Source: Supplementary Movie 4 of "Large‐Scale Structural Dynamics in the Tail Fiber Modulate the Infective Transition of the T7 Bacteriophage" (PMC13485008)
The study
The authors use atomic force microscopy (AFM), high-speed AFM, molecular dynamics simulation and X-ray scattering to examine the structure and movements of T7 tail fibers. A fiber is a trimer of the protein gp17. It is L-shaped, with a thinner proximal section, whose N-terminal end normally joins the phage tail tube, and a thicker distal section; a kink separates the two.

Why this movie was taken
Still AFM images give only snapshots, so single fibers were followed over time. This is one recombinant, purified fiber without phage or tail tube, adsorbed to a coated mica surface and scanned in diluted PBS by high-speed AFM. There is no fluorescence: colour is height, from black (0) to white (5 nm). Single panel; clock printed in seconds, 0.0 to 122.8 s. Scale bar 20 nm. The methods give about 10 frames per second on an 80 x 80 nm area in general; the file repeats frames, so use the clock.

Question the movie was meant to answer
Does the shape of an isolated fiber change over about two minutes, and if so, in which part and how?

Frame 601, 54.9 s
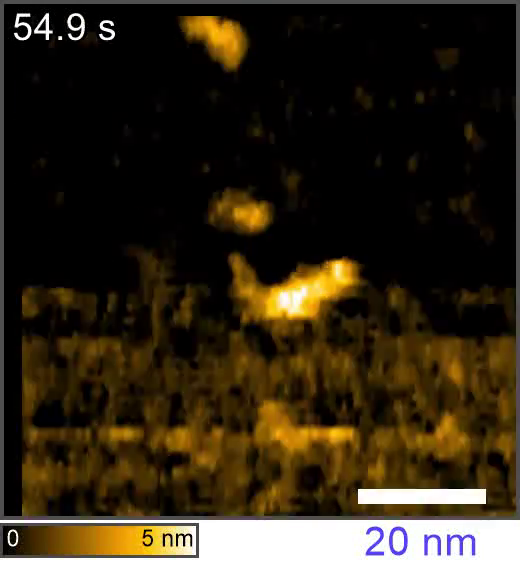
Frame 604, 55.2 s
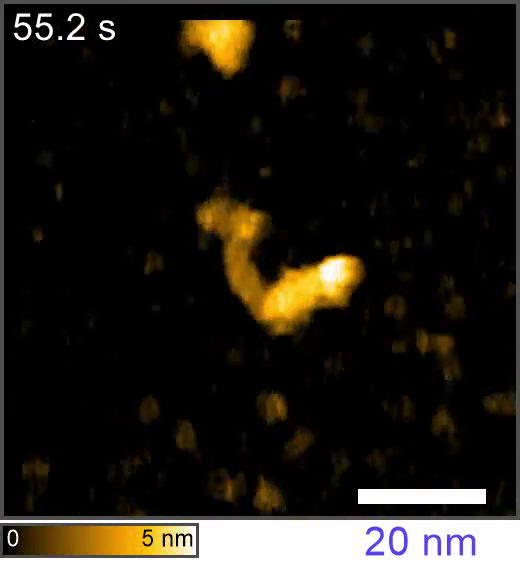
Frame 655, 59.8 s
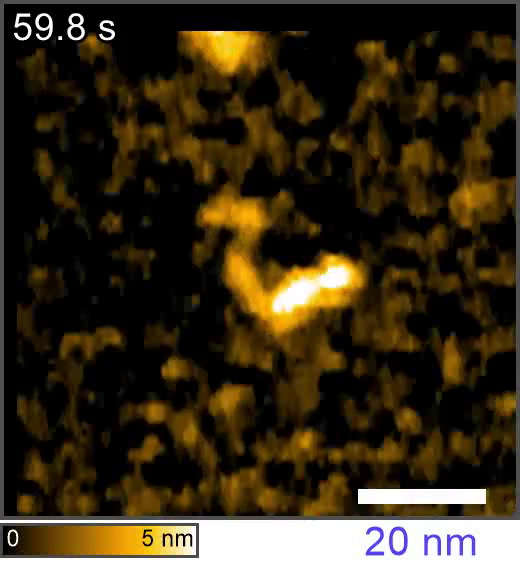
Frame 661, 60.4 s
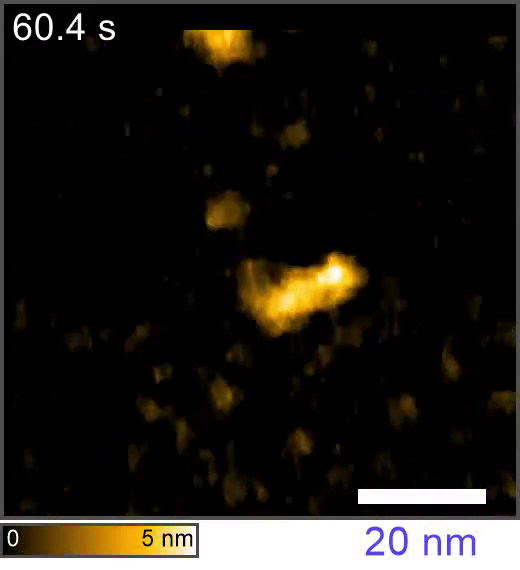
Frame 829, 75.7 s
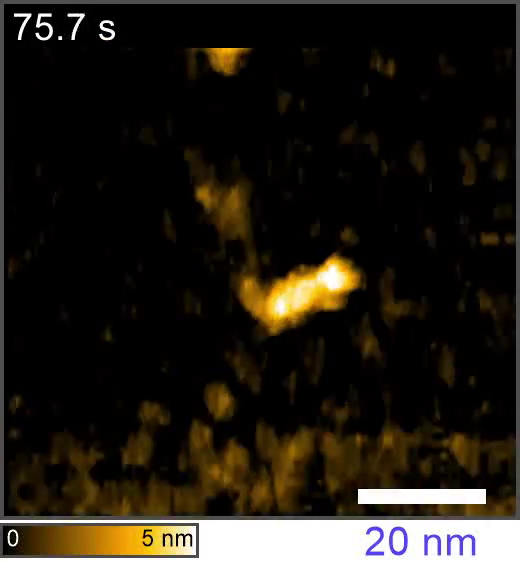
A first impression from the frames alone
One site marks the bend, the thinning, the gaps and the end of the surviving stub, suggesting a built-in weak point in the trimer. Seen: the fold appears about 9 nm from the kink. In the bent state the shaft narrows and intermittently gaps at about 10-12 nm, visible at 54.9, 56.3 and 59.5 s. After the collapse the surviving stub ends at about 8 nm. Inference: these positions agree within the resolution, so they may mark one defect, such as a break in the heptad pattern, a short linker or a change of helix register. On a phage such a spot could act as an elbow distinct from the kink. It could instead be where a surface contact happened to grip.

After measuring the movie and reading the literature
Virus tail fiber folds mid-shaft, then frays back
In one filmed T7 tail fiber, the thin arm folded once about 9 nm from its kink, thinned just beyond the fold and six seconds later lost its outer part from view; the remaining stub ended nearer the kink and then shortened again, so the marks do not share one fixed spot.

The decisive test, whether other fraying fibers bend or thin at the same place, cannot be run: there is one fraying fiber, one bend and one collapse. The available comparisons go against a shared weak point.

The thin arm of the T7 fiber is a three-stranded coiled coil. The first reader proposed that its fold, its thinning and the end of the surviving stub mark one built-in weak point. I measured each separately.

The fold is real. At 54 s the outer part moves aside between two kept frames, about 0.27 s, while the inner part stays. The bend lies at 9.0 nm from the kink in per-frame fits (10-90% range 7.4-10.2 nm) and 9.5 nm on the median contour, in all 23 frames of this event. The thinning is also real, at 11.4 +/- 0.65 nm, about 2 nm past the bend. The gap at 54.9 s coincides with a baseline jump and carries little weight.

The third mark does not hold. After 60.4 s the stub ends at about 7.3 nm, and after about 77-82 s at about 4.8 nm at a 1.2 nm threshold. Lower thresholds bring the early value to 8.5 nm, but the stub still retreats. Three random positions would agree this well 25% of the time, and bend and neck belong to one event.

Nothing else singles out the site. It shows no special dip before the fold. Neither of two other single fibers shows a stable elbow or neck there, although 6 of 51 automatic fits in Movie 2 met the elbow criterion, probably because of the kink. Simulated mean turns stay within 4 degrees, and predicted confidence is uniform. None of these controls frayed, so failure only under load remains possible.

My preferred reading, about 0.5 and for this fiber only, is that the outer arm swung aside, perhaps helped by tip or surface contact, and the shaft then lost height toward the kink in steps. Strand separation is inferred. Two measurements speak against a simple version: the head was compact just before the bend, and the outer volume halved during it.

Fig. 6a/3 of the paper shows the folded state and Fig. 6b the stepwise loss, read as progressive unwinding. I found no mention of the elbow. Because the kymogram follows a fixed line, its first break may include sideways motion. A hinge inside a trimeric coiled coil is known from laminin-332. What remains new is one elbow, located once.

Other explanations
1) Built-in weak point at 9-11 nm, about 0.1. For: bend and neck keep their places in 23 frames of 1 event. Against: they are not independent; the stub end is 2-6 nm nearer the kink and moves; 0 of 2 other fibers show it. Movie 2 is nearly straight beyond the kink (ridge 78 to 70 deg from 6 to 18 nm), Movie 3 curves smoothly (74 to 53 deg from 4.5 to 15 nm), and neither has a 9-13.5 nm minimum below 1.3 nm (0 of 51 and 0 of 25 blocks). In Movie 2, 6 of 51 block fits met the automatic elbow criterion (over 45 deg, vertex 7.5-10.5 nm); I attribute these to the kink inside the fit range, not checked block by block; 0 of 25 in Movie 3. Simulated mean local turns are within 4 deg at 5-12 nm (one projection), and predicted confidence is 70-90 along the mid-shaft. None of these controls frayed, so a point failing only under load is not excluded.
2) Tip push or surface grip sets the elbow, about 0.3, compatible with the best explanation. For: the head shifts about 5-6 nm sideways, parallel to the noise bands and so probably along the fast-scan axis (inference); feedback is slightly disturbed before the bend (583, 589) and clearly before collapse (655, 658). Against: larger disturbances, for example at 40.9 and 43.9 s, had no lasting fold after them.
3) Scan or display artefact, under 0.03 for the bend. The gap at 54.9 s coincides with a baseline jump (0.72 nm in frame 601), so that gap is doubtful; bend and neck persist through mostly quiet frames.

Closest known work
Nearest, opened: PMC13485008, the same movie; reports progressive unwinding of the proximal coiled coil, halting at the hinge. What is left as new is small: the position and abruptness of the elbow, the neck beyond it, and the caution about a straight-line kymogram. PMC10888245 (opened at passages): HS-AFM of laminin-332, also a trimeric coiled coil, switching repeatedly between straight and sharply bent at a hinge mapped across molecules, with partial local unwinding predicted. Same kind of motion; here it is another protein, one molecule, one bend, no return. PMC4785793 (abstract only): condensin coiled coils are very flexible in HS-AFM; dimeric. PMC4786415 (abstract only): insertions into trimeric coiled-coil heptads locally break the helix; relevant only as a mechanism.

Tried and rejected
First registration script returned no output; rerun on a smaller crop. Searched for a height precursor at the future bend: none beyond the other dip. Tested background noise as sole trigger: not consistent. Expected the head to be most splayed just before the bend; it was instead compact, and this support was withdrawn. Single-frame vertex fits on straight shafts are unreliable. The automatic Movie 2 fit gave a bend at 6 nm, rejected because the ridge jump there is the kink. Not run: coiled-coil prediction on the verified sequence, per-residue simulated flexibility, full-rate frames (every third frame was decoded), a second fraying fiber. Searches found no open paper on a mid-shaft break in the T7 fiber.

